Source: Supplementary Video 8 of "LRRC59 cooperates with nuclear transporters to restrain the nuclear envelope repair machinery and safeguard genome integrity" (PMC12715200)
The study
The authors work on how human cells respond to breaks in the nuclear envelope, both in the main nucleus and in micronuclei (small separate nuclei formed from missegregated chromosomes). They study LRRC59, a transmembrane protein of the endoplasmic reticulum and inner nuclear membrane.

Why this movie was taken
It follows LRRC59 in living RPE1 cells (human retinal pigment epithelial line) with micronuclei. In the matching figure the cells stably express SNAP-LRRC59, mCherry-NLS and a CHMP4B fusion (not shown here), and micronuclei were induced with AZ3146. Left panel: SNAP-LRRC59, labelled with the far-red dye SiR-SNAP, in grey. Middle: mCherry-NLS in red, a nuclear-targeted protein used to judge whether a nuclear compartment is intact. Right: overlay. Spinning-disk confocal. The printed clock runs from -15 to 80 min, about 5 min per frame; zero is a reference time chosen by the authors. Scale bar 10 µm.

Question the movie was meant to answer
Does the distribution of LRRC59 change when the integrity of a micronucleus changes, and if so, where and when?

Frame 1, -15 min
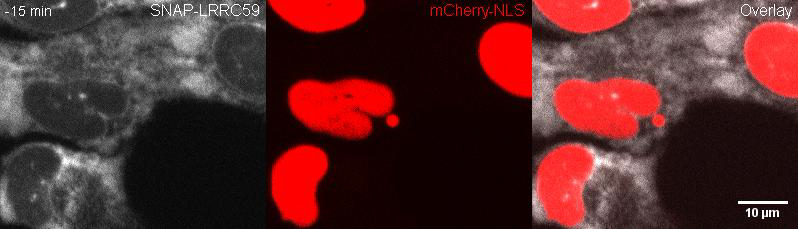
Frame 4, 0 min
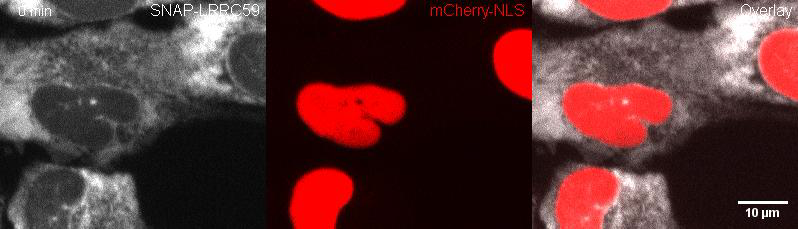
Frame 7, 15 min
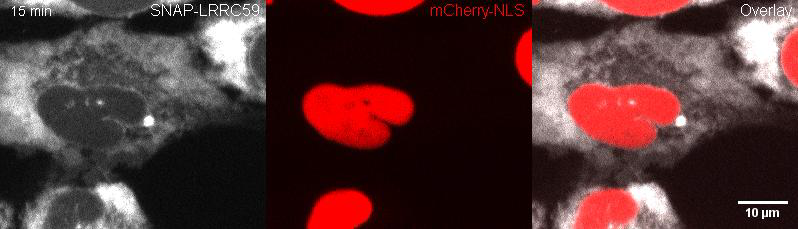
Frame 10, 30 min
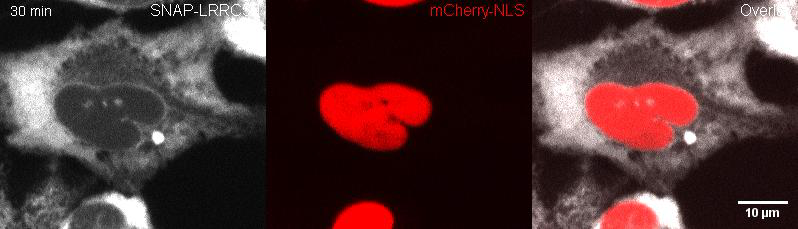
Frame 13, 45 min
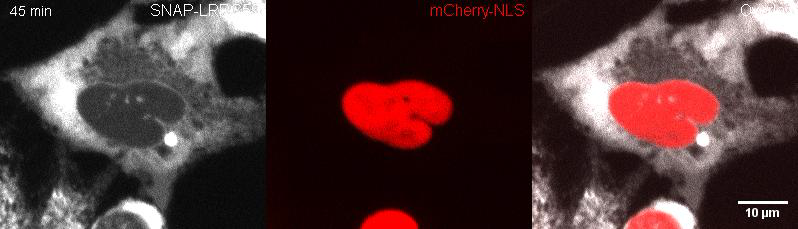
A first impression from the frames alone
LRRC59 capture is delayed, then abrupt: no focus at 0 or 5 min, nearly saturated at 10 min, slower widening afterwards. Frames: mCherry-NLS is lost between frames 3 and 4. LRRC59 shows no distinct focus in frames 4 and 5, a compact centre-bright focus in frame 6, and a wider one by frame 9. Known: ER membrane proteins usually diffuse over micrometres in seconds to about a minute, so supply alone should not impose a 5 to 10 min wait. Inference: a threshold step, such as chromatin collapse, ESCRT-III assembly or ER entry through an enlarged hole, probably gates capture. The centre-bright start suggests infilling rather than a spreading coat. Caveats: one event, clipping, a single plane, and the focus is linked to the vanished micronucleus only by position (roughly a micrometre from where it was expected).

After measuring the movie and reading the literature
Membrane protein fills burst micronuclei over minutes
After a micronucleus bursts, the membrane protein LRRC59 builds up on it over minutes; the sudden jump in this one movie is sharpened by 5-minute sampling and clipped brightness, and the paper already plots a gradual average rise.

First, what could not be tested: this is one micronucleus, sampled every 5 minutes in one displayed plane, with no DNA or CHMP4B channel. No cause of timing can be established from it.

When a micronucleus bursts, LRRC59, an ER and inner-nuclear-membrane protein, collects on it. The first reader saw no focus at 0 or 5 min, near saturation at 10 min, then widening, and inferred a threshold gating capture.

The jump is real. Area above grey level 200 goes from 0 to 53 pixels between 5 and 10 min, and the main nucleus stays equally sharp, so the whole cell did not shift focus. But the earlier frames are not silent. Before rupture the micronucleus is a dark hole in the LRRC59 channel; by 0 min the hole has gone, and at 5 min a spot in the top 0.8% of cytoplasmic contrast lies near its last position. I cannot prove that spot is the micronucleus. From 10 min the focus is clipped at little more than three times cytoplasm. Clipping alone can make a fixed-size body seem to widen, and infilling cannot be told from coating.

The one other LRRC59 movie, in HeLaK cells, is unclipped early. There the site climbs steadily from 1.4 to 3.3 times cytoplasm between 5 and 30 min. Its start is weak: 3.0 SD above surroundings at 5 min, 5.0 at 10 and 7.5 at 15. Displayed at the main movie's brightness it would look more abrupt, but still slower than the main event. CHMP4B is detected more strongly at first, but equal-stringency thresholds show this may only be better contrast, so I draw no order from it.

The paper already reports this. Fig. 8b shows this very cell, without the 5 min frame. Fig. 8c averages 39 RPE1 cells, already rising at 0 min and about halfway up by 5 min. Supp. Fig. 8B shows a steady mean rise in 56 HeLaK cells and sets zero at the first frame after rupture, so true rupture is up to one interval earlier. Loss of the LEMD2-binding lumenal domain reduces enrichment; that binding sets the pace is inference.

So a gate is not supported: 1 of 1 RPE1 event looks abrupt, 1 of 1 HeLaK event is graded, and both averages rise without a lag. Averages could hide staggered switches, so single-cell switching in RPE1 is not excluded. Laser-rupture work at 15-30 s (PMC11445188) times BAF, LEMD2 and CHMP7, not LRRC59. I score this as an already plotted time course with an over-read shape.

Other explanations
1. Threshold gate (chromatin collapse, ESCRT-III assembly, larger hole), about 10-15%. For: one-interval jump in 1 of 1 RPE1 event. Against: graded in 1 of 1 HeLaK event; both population means already rise by 0-5 min; the LRRC59 hole has gone at 0 min. No specific gate is testable here.

2. MN itself out of plane at 0-5 min, about 10%. For: single displayed plane; nothing marks the MN after mCherry is lost; the focus reappears 1.2 µm or more from its last position. Against: main-nucleus edge sharpness is constant, though this does not exclude a small MN moving alone.

3. Focus is another structure, <3%. The paper's arrows place it at the MN; Video 9 shows hole-to-focus continuity.

4. CHMP4B leads and LRRC59 follows: cannot be judged. In Video 9 at 5 min CHMP4B peaks at 9.7 SD and LRRC59 at 3.0 SD; half-maximum areas are 66 and 37 px, but 67 and 61 px at 10 min. At 2 SD all LRRC59-rich pixels lie within CHMP4B, but at 3 SD or more there are none. The structured ER background lowers LRRC59 detectability, so apparent order may be a sensitivity effect. One event.

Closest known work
Nearest: PMC12715200 (source, opened): same cell (Fig. 8b), same measurement averaged over 39 RPE1 and 56 HeLaK cells; it describes rapid accumulation, not a gate. What is left as new: only the unproven possibility of a switch in single cells.
PMC11445188 (opened): laser rupture with 15-30 s imaging; BAF recruitment at micronuclei and primary nuclei, LEMD2 before CHMP7 at primary nuclei; no LRRC59.
PMC6465242 (opened): CHMP7 labels about 20-25% of micronuclei, ESCRT-III accumulates aberrantly; no LRRC59 in passages read.
PMC6359192 (not opened; search result): LRRC59 targeting to ER and inner nuclear membrane.

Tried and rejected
Registration on the main nucleus to test whether the site is empty at 0-5 min: hole gone, candidate spot at 5 min; registration is poorer for frames 1, 8 and 9. Clip-aware fits: not decisive. Flux after 75 min discarded because the hand-set position missed the focus. Video 9 positions at 0-5 min in a check were wrong and redone in a check. An apparent CHMP4B lead in Video 9 (89% of LRRC59 area inside CHMP4B, 42% the reverse) did not survive equal-stringency thresholds as evidence of order. Video 10: LEMD2 brightens over minutes but lacks a rupture marker.

